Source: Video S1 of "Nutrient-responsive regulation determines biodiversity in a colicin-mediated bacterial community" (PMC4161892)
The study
The authors grow Escherichia coli strains that produce, resist or are sensitive to the antibacterial protein colicin E2 in microfabricated silicon habitats. They ask how growth medium and regulation of the colicin operon affect the community.

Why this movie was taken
It follows a mutant producer in M9 minimal medium with glucose. Its colicin plasmid, pColE2-TT, has two nucleotides changed (AC to TT) in the binding site for the regulator CsrA on the lysis gene transcript, a change meant to stop CsrA binding. Blue: producer strain. Green: sensitive strain, without the plasmid. Red: E2-Crimson, a reporter of colicin promoter (P sos) activity carried by the producer; red and blue together look magenta. One field, fluorescence microscopy: two square habitat patches (each 100 × 100 × 15 µm) side by side, joined by a narrow corridor (50 × 5 × 15 µm). Images were taken every 30 min; the file has about 46 frames. No clock or scale bar is seen in the frames supplied.

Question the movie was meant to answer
How do mutant producer cells and nearby sensitive cells behave over time in glucose medium, and when and where is the colicin promoter active?

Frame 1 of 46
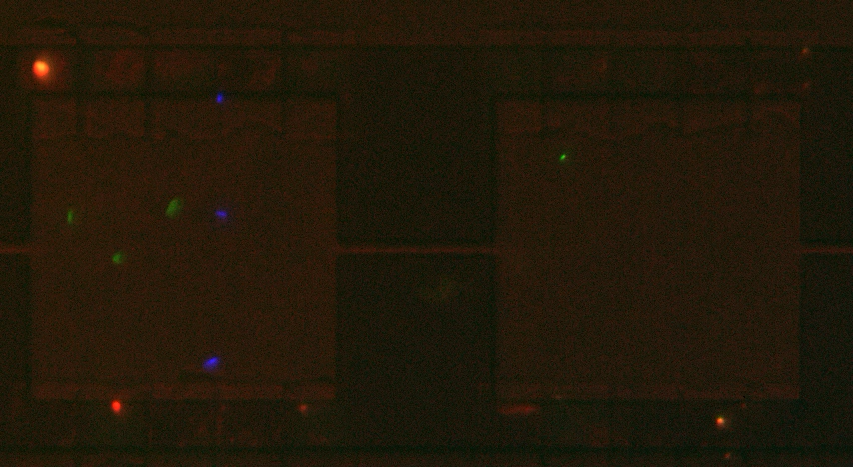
This is a small community of two E. coli strains sharing glucose and space, one carrying the plasmid for colicin E2, a DNase. From other work, LexA represses the colicin operon until DNA damage triggers the SOS response. The operon then yields colicin bound to its immunity protein, plus a lysis protein that lets the colicin out at the cost of the producing cell's life. Released toxin enters sensitive cells through the BtuB receptor and the Tol system and cuts their DNA, while immunity protein protects the producer's kin. CsrA normally holds back translation of the lysis gene, so colicin can accumulate before release. The TT mutation should loosen that brake, and the movie asks how this changes promoter activity, producer survival and killing of neighbours. E2-Crimson reports promoter firing, not toxin release or lysis.

The community is now at its founding stage, sparse and probably far from nutrient limitation. One patch holds three sensitive cells or small clusters and two producers, with a third producer at its border; the neighbouring patch has a single sensitive founder. No producer shows E2-Crimson clearly above background, so the operon appears largely silent. The bright spots outside the patches lack the producer marker and are not evidence of induction.

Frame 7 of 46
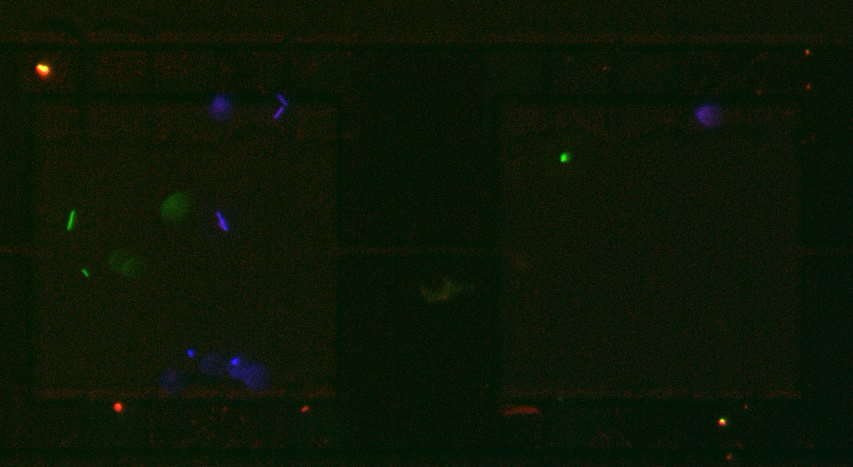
Both strains are growing slowly on glucose over these nominal three hours, and producers are gaining ground through growth and probably arrivals. The producer group near the lower wall goes from one spot to about five cells or small clusters, while the central producer elongates and appears to be dividing. Producers also appear in the neighbouring patch and near the first patch's upper wall, probably by swimming in or settling into view. Sensitive cells remain alive: one has become a pair, another small rod has appeared, and the leftmost rod has lengthened without visibly dividing. That is compatible with slow growth, so it is not evidence of DNA damage. The soft discs are cells out of focus in the 15 µm deep patch, not swollen cells.

The colicin promoter is now weakly active in some producers. E2-Crimson is clearest in the upper-wall newcomer and appears in the central cell and the neighbouring patch's producer, while the lower group stays near background. This cell-to-cell variation probably reflects sporadic SOS or leaky LexA repression. No lysis or killing is visible.

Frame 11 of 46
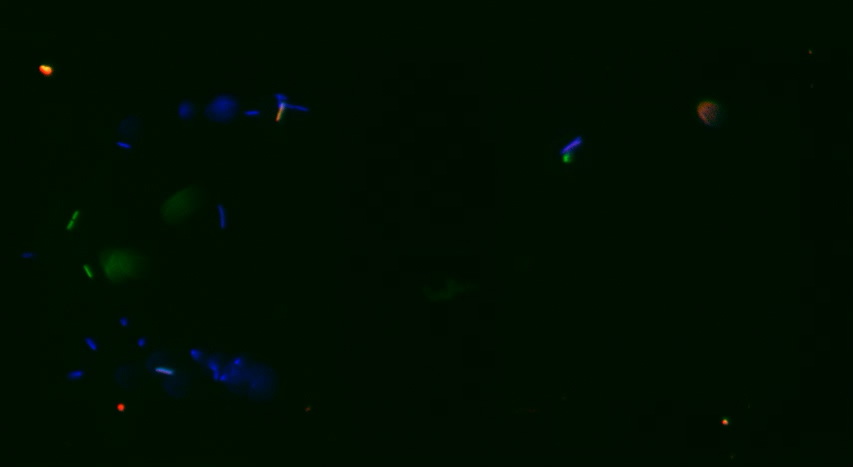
A few producers have now strongly switched on the colicin operon while their kin stay silent. E2-Crimson is obvious in one rod of the upper-wall cluster and in the neighbouring patch's out-of-focus producer, both weakly active earlier, and both have lost about two thirds of their producer marker. The rod touching that patch's sensitive founder has carried weak E2-Crimson since it arrived at frame 9. A lower-group rod also lights up, with a less clear share. Three of these four brighten steeply within 30 minutes, as expected if DNA damage trips LexA cleavage in single cells; low expression apparently preceded full firing in some. The display darkened after frame 7, so the weak signal's apparent loss then is not evidence that it stopped. The brightest cells also give signal in the sensitive strain's channel, probably bleed-through, immature reporter or another reporter.

Growth continues. Producers multiply and scatter around the lower group, while one of the central pair left, probably by swimming. The out-of-focus sensitive cluster brightens, as expected if it is growing. The leftmost sensitive rod has divided, but the pair is no longer than the rod was at frame 8 (about 8 µm), so division finished without visible elongation. I see no lysis or killing yet.

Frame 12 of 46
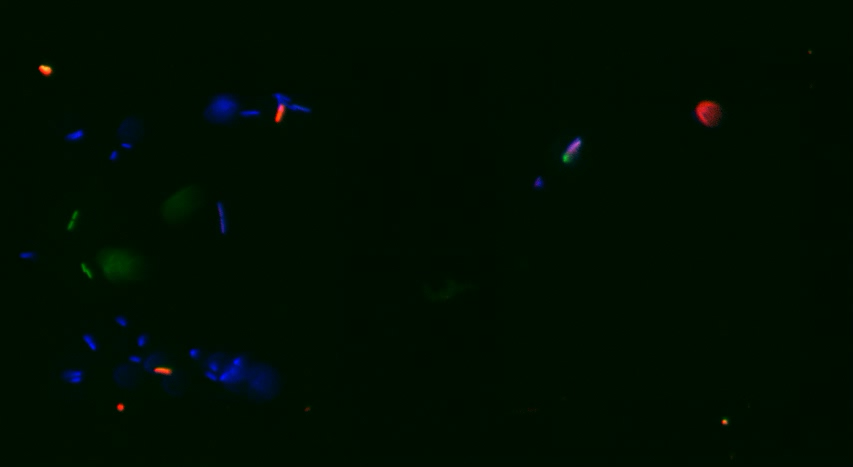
The colicin operon's response is deepening in the producers that had switched on, and one more is joining. In the upper-wall and lower-group rods, E2-Crimson now dominates while the producer marker has nearly gone. Growth cannot dilute a protein that fast in 30 minutes, so lysis protein has probably made their envelopes leaky, letting the smaller marker escape while E2-Crimson, a larger tetramer, stays. In other work the same AC-to-TT change cut the delay between colicin and lysis-gene expression to about 12 minutes (PMC5916893), which fits such early leakage. The marker falls in its own channel, so masking by E2-Crimson in the overlay is unlikely, though quenching or breakdown remain possible. Both rods keep their outlines, so neither has burst.

The central producer now shows weak E2-Crimson and is about a third longer without clearly dividing. Known SOS induction of SulA, which blocks division, could explain this, though tilt could too. The rod beside the neighbouring patch's sensitive founder has also brightened, and a newcomer to that patch shows a trace of E2-Crimson.

Silent producers keep multiplying and moving. Sensitive cells survive; the lower rod is kinked at mid-length, probably dividing. Any colicin released has not visibly stopped them.

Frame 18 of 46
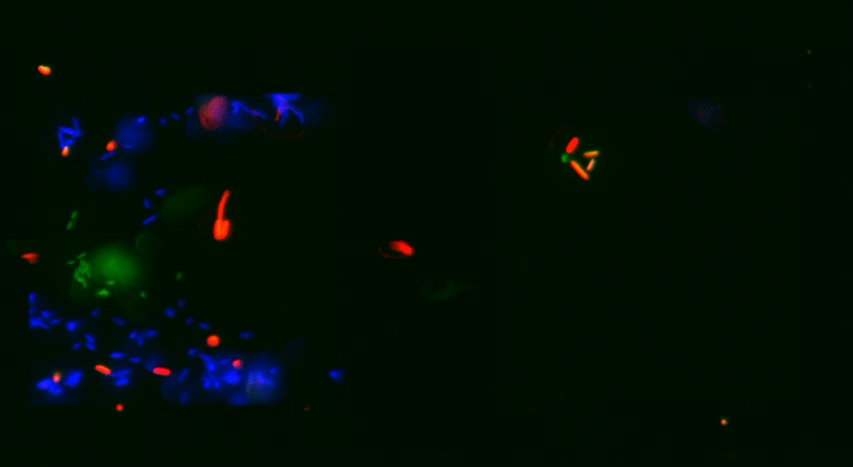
More producers have committed to the colicin operon, while silent kin keep multiplying. The central producer lengthened with E2-Crimson weakly on, folded and brightened steeply. Scattered cells in the lower and upper groups followed, as did a producer that appeared in the corridor. In the neighbouring patch, a newcomer divided and its progeny lit up together beside the sensitive founder, suggesting inherited or shared DNA damage.

Newly induced cells show signal in the sensitive strain's channel before E2-Crimson dominates, so simple bleed-through looks wrong; an immature E2-Crimson form or second reporter is likelier.

Induction looks terminal: the lower-group rod has stayed the same length since it lit up, unlike its dividing neighbours. The neighbouring patch's out-of-focus producer lost most E2-Crimson within about an hour. The upper-wall rod faded while a faint arc of E2-Crimson formed several micrometres away and strengthened, which suggests that it leaked its contents, probably with colicin.

Sensitive cells beside the lower group still form a growing microcolony. The leftmost pair and the neighbouring founder do not grow, but both had stalled before strong firing began: the pair has kept its length since frame 8, and the founder looked unchanged before any producer reached it. Colicin from the bright producers therefore need not be the cause.

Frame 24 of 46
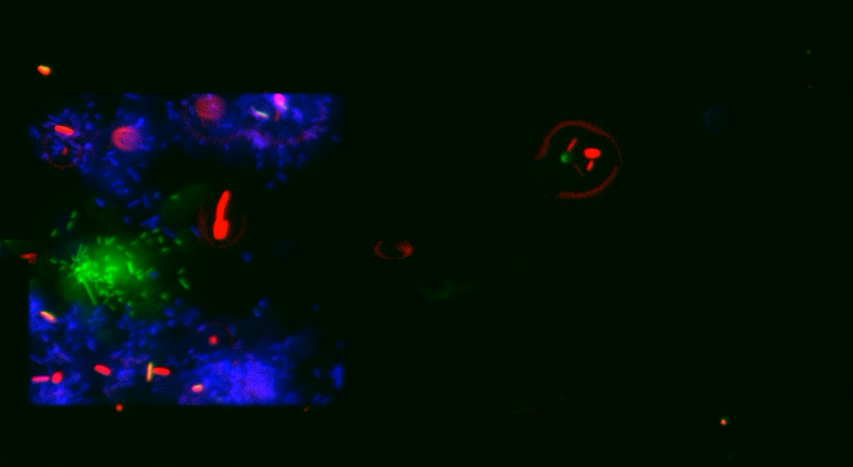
Silent producers and the main sensitive microcolony both kept growing over these nominal three hours, while a small minority of producers kept entering the colicin pathway. Producers now crowd both walls and reach the microcolony, which has grown to several dozen rods. Any colicin released so far is therefore not stopping it. One sensitive rod there is unusually long, perhaps from sublethal DNA damage, and the neighbouring founder remains single.

Individual induction runs its course in hours. A deep producer in the lower group brightened, then lost its distinct E2-Crimson disc between frames 21 and 22, and the corridor cell lost most of its E2-Crimson. Lysis is likely, though swimming away could explain the deep cell. The two lower rods remain bright without growing, so cells differ in when, or whether, they burst.

New inducers again show sensitive-channel signal before E2-Crimson dominates, while one lower rod retains its producer marker, so rapid marker loss is not universal.

A ring of E2-Crimson now surrounds the neighbouring patch's induced group, about 12 µm from its centre. It grows from almost nothing while the cells inside lose about half their signal after frame 19. An optical halo should dim with its source, so the ring is probably protein released by these cells; why it collects in a ring is unknown.

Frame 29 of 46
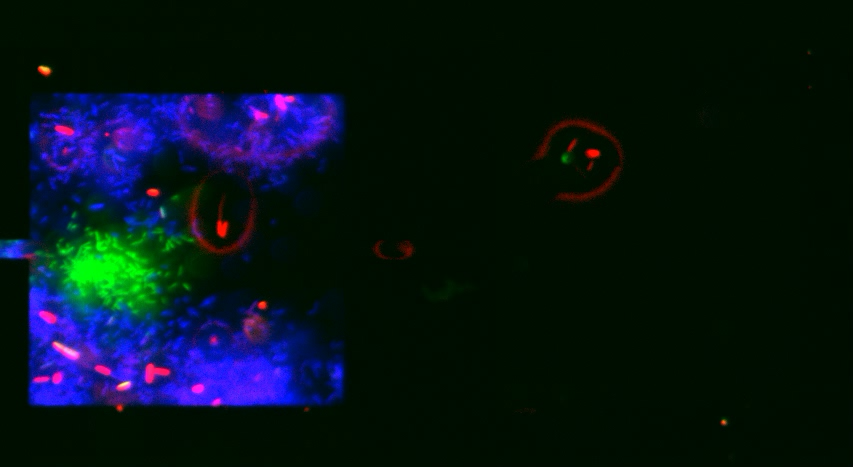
Both strains are still growing, and sensitive cells have not visibly yielded to colicin. The main sensitive microcolony has spread and thickened, although producers abut and mingle with it; its very long rod is no longer distinguishable. The released dose is probably too small or diluted. Silent producers now fill much of the patch and the channel on its far side, yet barely colonise the neighbouring patch, where the sensitive founder remains stalled.

Colicin-promoter activity stays confined to scattered cells. Several producers switch on near the colony and lower wall, typically moving to strong E2-Crimson within about an hour of first brightening; one is an elongated rod, compatible with SOS-blocked division.

The central filament's upper arm abruptly loses most E2-Crimson between frames 25 and 26, while its lower part remains. A ring around the filament strengthens at the same step and goes on brightening as the cell dims. This supports leakage or lysis of one segment, with released protein collecting about 10 µm away. The neighbouring patch's ring likewise gains as its cells fade. Colicin may escape with it, but only E2-Crimson is seen.

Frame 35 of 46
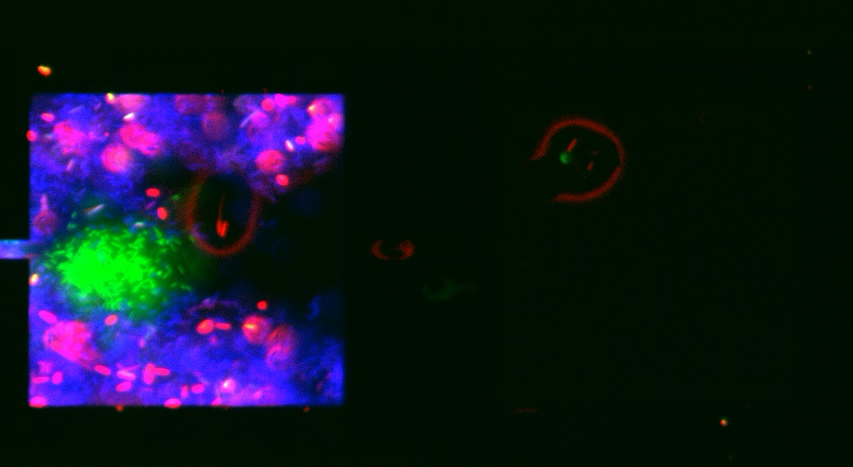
Colicin-promoter activity is spreading through the producer population, in contrast to the scattered activations before. Over these nominal three hours, many producers switch on along the upper wall, in the far lower corner and near the lower edge of the sensitive colony. Many appear as soft discs because they lie deep in the patch. A larger population explains part of the rise, but crowding, nutrient stress or DNA damage from released colicin E2 may also be triggering SOS. Most producers still look silent, and individual cells still pass from sensitive-channel signal to dominant E2-Crimson within about 30–90 minutes.

The neighbouring patch's brightest producer loses most of its signal within an hour and almost all by now, consistent with lysis. The sensitive founder beside it persists without growing.

The main sensitive colony mostly becomes denser, with little outward spread, perhaps because surrounding producers restrict space and glucose. No killing front is visible, so increased promoter activity has not yet visibly harmed it.

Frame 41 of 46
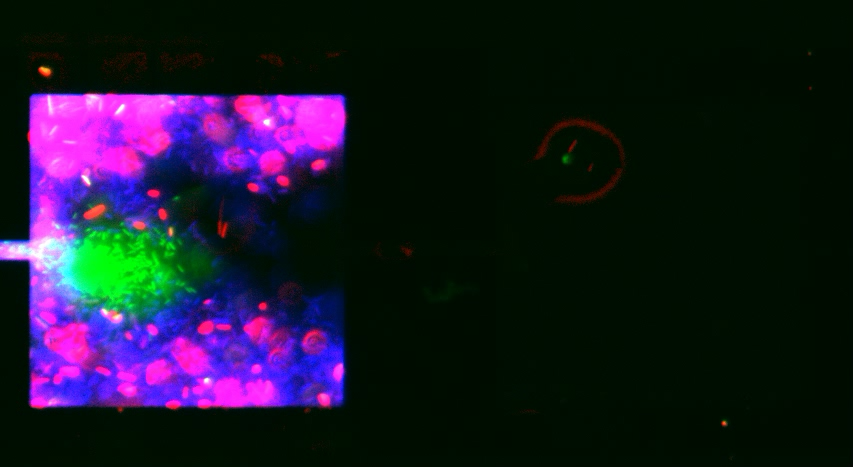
Producers have moved from scattered to regional colicin-operon activation. Over these nominal three hours, the E2-Crimson-bright area doubles to about 30% of the patch, merging across the far upper corner and spreading along the upper and lower walls, although dark producers remain between. Light from deep, overlapping cells exaggerates this continuity. Clustering in crowded areas suggests a shared trigger, probably starvation stress or DNA damage, rather than independent accidents. In other work, colicin E2 released by clonemates can itself induce production (PMC7372221).

The far-side channel follows late. Its packed producers, dimly positive before, brighten sharply between frames 38 and 39, and by now signal in all three channels reaches the sensitive colony's edge. That mixture matches early induction seen in single cells, but mixed-in sensitive cells could contribute.

Several induced rods near the colony persist for the whole interval. One passes from mixed signal to dominant E2-Crimson within about 90 minutes and widens without bursting, so promoter firing does not mean prompt lysis.

The sensitive colony has stopped spreading but keeps its signal, and some rods at its corridor-side edge hold their places; growth arrest is plausible, killing is not shown. The central ring fades faster than its filament, with a faint haze around it in frames 37 and 38, as if released protein were dispersing.

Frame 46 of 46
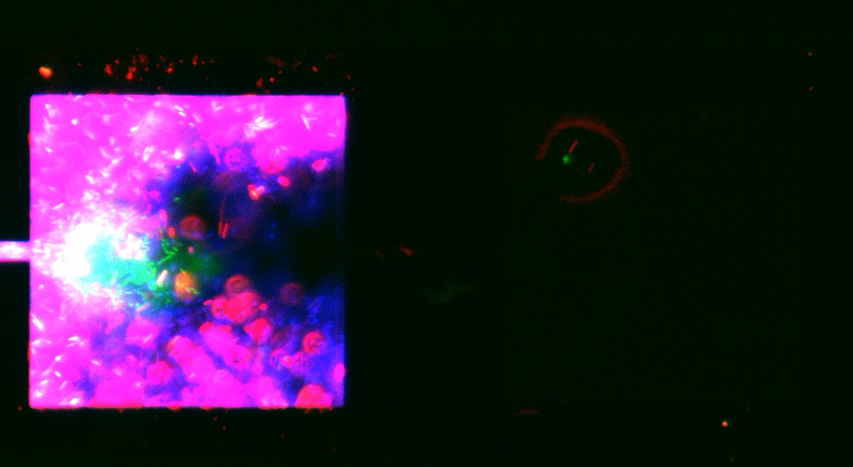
Colicin-operon activity is now near-general in crowded parts of the patch, and producer signal has overrun most of the sensitive colony. Over these nominal two and a half hours, the E2-Crimson-bright area grows from about 30% to 57% of the patch, becoming almost continuous along the upper wall and channel side, then across much of the lower region. Rods with signal in all three channels multiply there, as expected from many recent inductions. Sparse producers toward the corridor stay mostly silent, which supports a crowding-linked trigger: starvation, or SOS from DNA damage, including damage by colicin from clonemates.

From the channel mouth, producer signal advances over the colony, most steeply after frame 43, and the area with sensitive-only signal shrinks by more than four fifths. Yet the sensitive channel stays bright over the colony's old core, so the frames show overlay or mixing, not loss of sensitive cells; newly induced producers, which also shine in that channel, may supply part of it. A fringe of recognisable sensitive rods remains. Some hold the same place throughout, compatible with growth arrest without lysis. Killing by colicin E2 is plausible, since cut DNA would not by itself erase stable fluorescent protein, but it is not shown.

The neighbouring patch's founder remains unchanged. Several older induced rods persist, so lysis still lags promoter firing in some cells.

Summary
This community pairs colicin E2 producers with a colicin-sensitive strain, and colicin-operon activation moves from rare single cells to most crowded producers. From other work, SOS signalling lifts LexA repression, colicin accumulates, and lysis protein releases it at the producer's expense. The TT mutation should weaken CsrA's restraint on lysis; the same change shortened the colicin-to-lysis delay to about 12 minutes in a reporter strain without the colicin plasmid (PMC5916893).

Nominally, scattered founders grew slowly with no clear E2-Crimson at 0 h and weak signal in a few producers by 3 h. By 5 h some fired strongly while silent kin multiplied. At 11.5–14 h firing remained sporadic and the sensitive colony still grew. Several induced cells dimmed while E2-Crimson rings formed around them, the movie's best sign that contents leaked out. From about 17 h firing spread through crowded producers (15% of the patch bright), and colony expansion slowed. By 20 h activation was regional (30%), including the far-side channel; by 22.5 h (57%) it was near-general except in the sparser area toward the corridor. Producer signal then overran the colony, leaving a fringe of recognisable sensitive rods, but the sensitive channel stayed bright beneath it.

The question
The movie answers promoter timing and location clearly, but the sensitive cells' fate only partly. Mutant producers first fire strongly as scattered individuals (frames 11–29), then in crowded zones along both walls (35–41), and finally across most of the dense population (46). Silent producers supply the growth. Sensitive cells form an expanding colony despite induced neighbours (frames 18–29), mostly thicken by 35, stop spreading by 41, and are largely overlaid by 46. Late growth arrest is likely; killing is plausible but unproven, since E2-Crimson reports neither colicin itself nor the death of sensitive cells. With no wild-type producer, other medium or producer-free sensitive control shown, the effects of the mutation and glucose cannot be isolated.

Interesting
1. Many newly induced producers show sensitive-channel signal before E2-Crimson dominates, and early ones lose their producer marker within about 30–90 minutes (frames 11–18). A green-emitting immature E2-Crimson or a second reporter could explain the first, early envelope leakage the second. Both sequences are fairly certain, their causes are not. Imaging producers alone, with and without the reporter plasmid and with a membrane-permeability dye, would test this.

2. E2-Crimson rings grow about 10–12 µm from fading induced cells (neighbouring patch, frames 18–33; central filament, 26–35). Ring and cells change in opposite directions, so released protein is likelier than an optical halo. Yet several induced rods persist for hours without dividing or bursting (lower group, frames 24–35), although the mutation should favour lysis. They may make too little lysis protein, or be dead ghosts. Labelled colicin with a lysis-gene reporter would show whether toxin follows the ring.

3. The neighbouring patch's isolated sensitive founder stays single for 22.5 h, while the main colony grows beside producers. It looked unchanged before any producer touched it at 4 h, so it was probably arrested or damaged early, without need of colicin from the induced cells that later surrounded it. The arrest is clear, the explanation speculative. Test lone founders beside colicin-null producers, with a sensitive-cell SOS reporter.

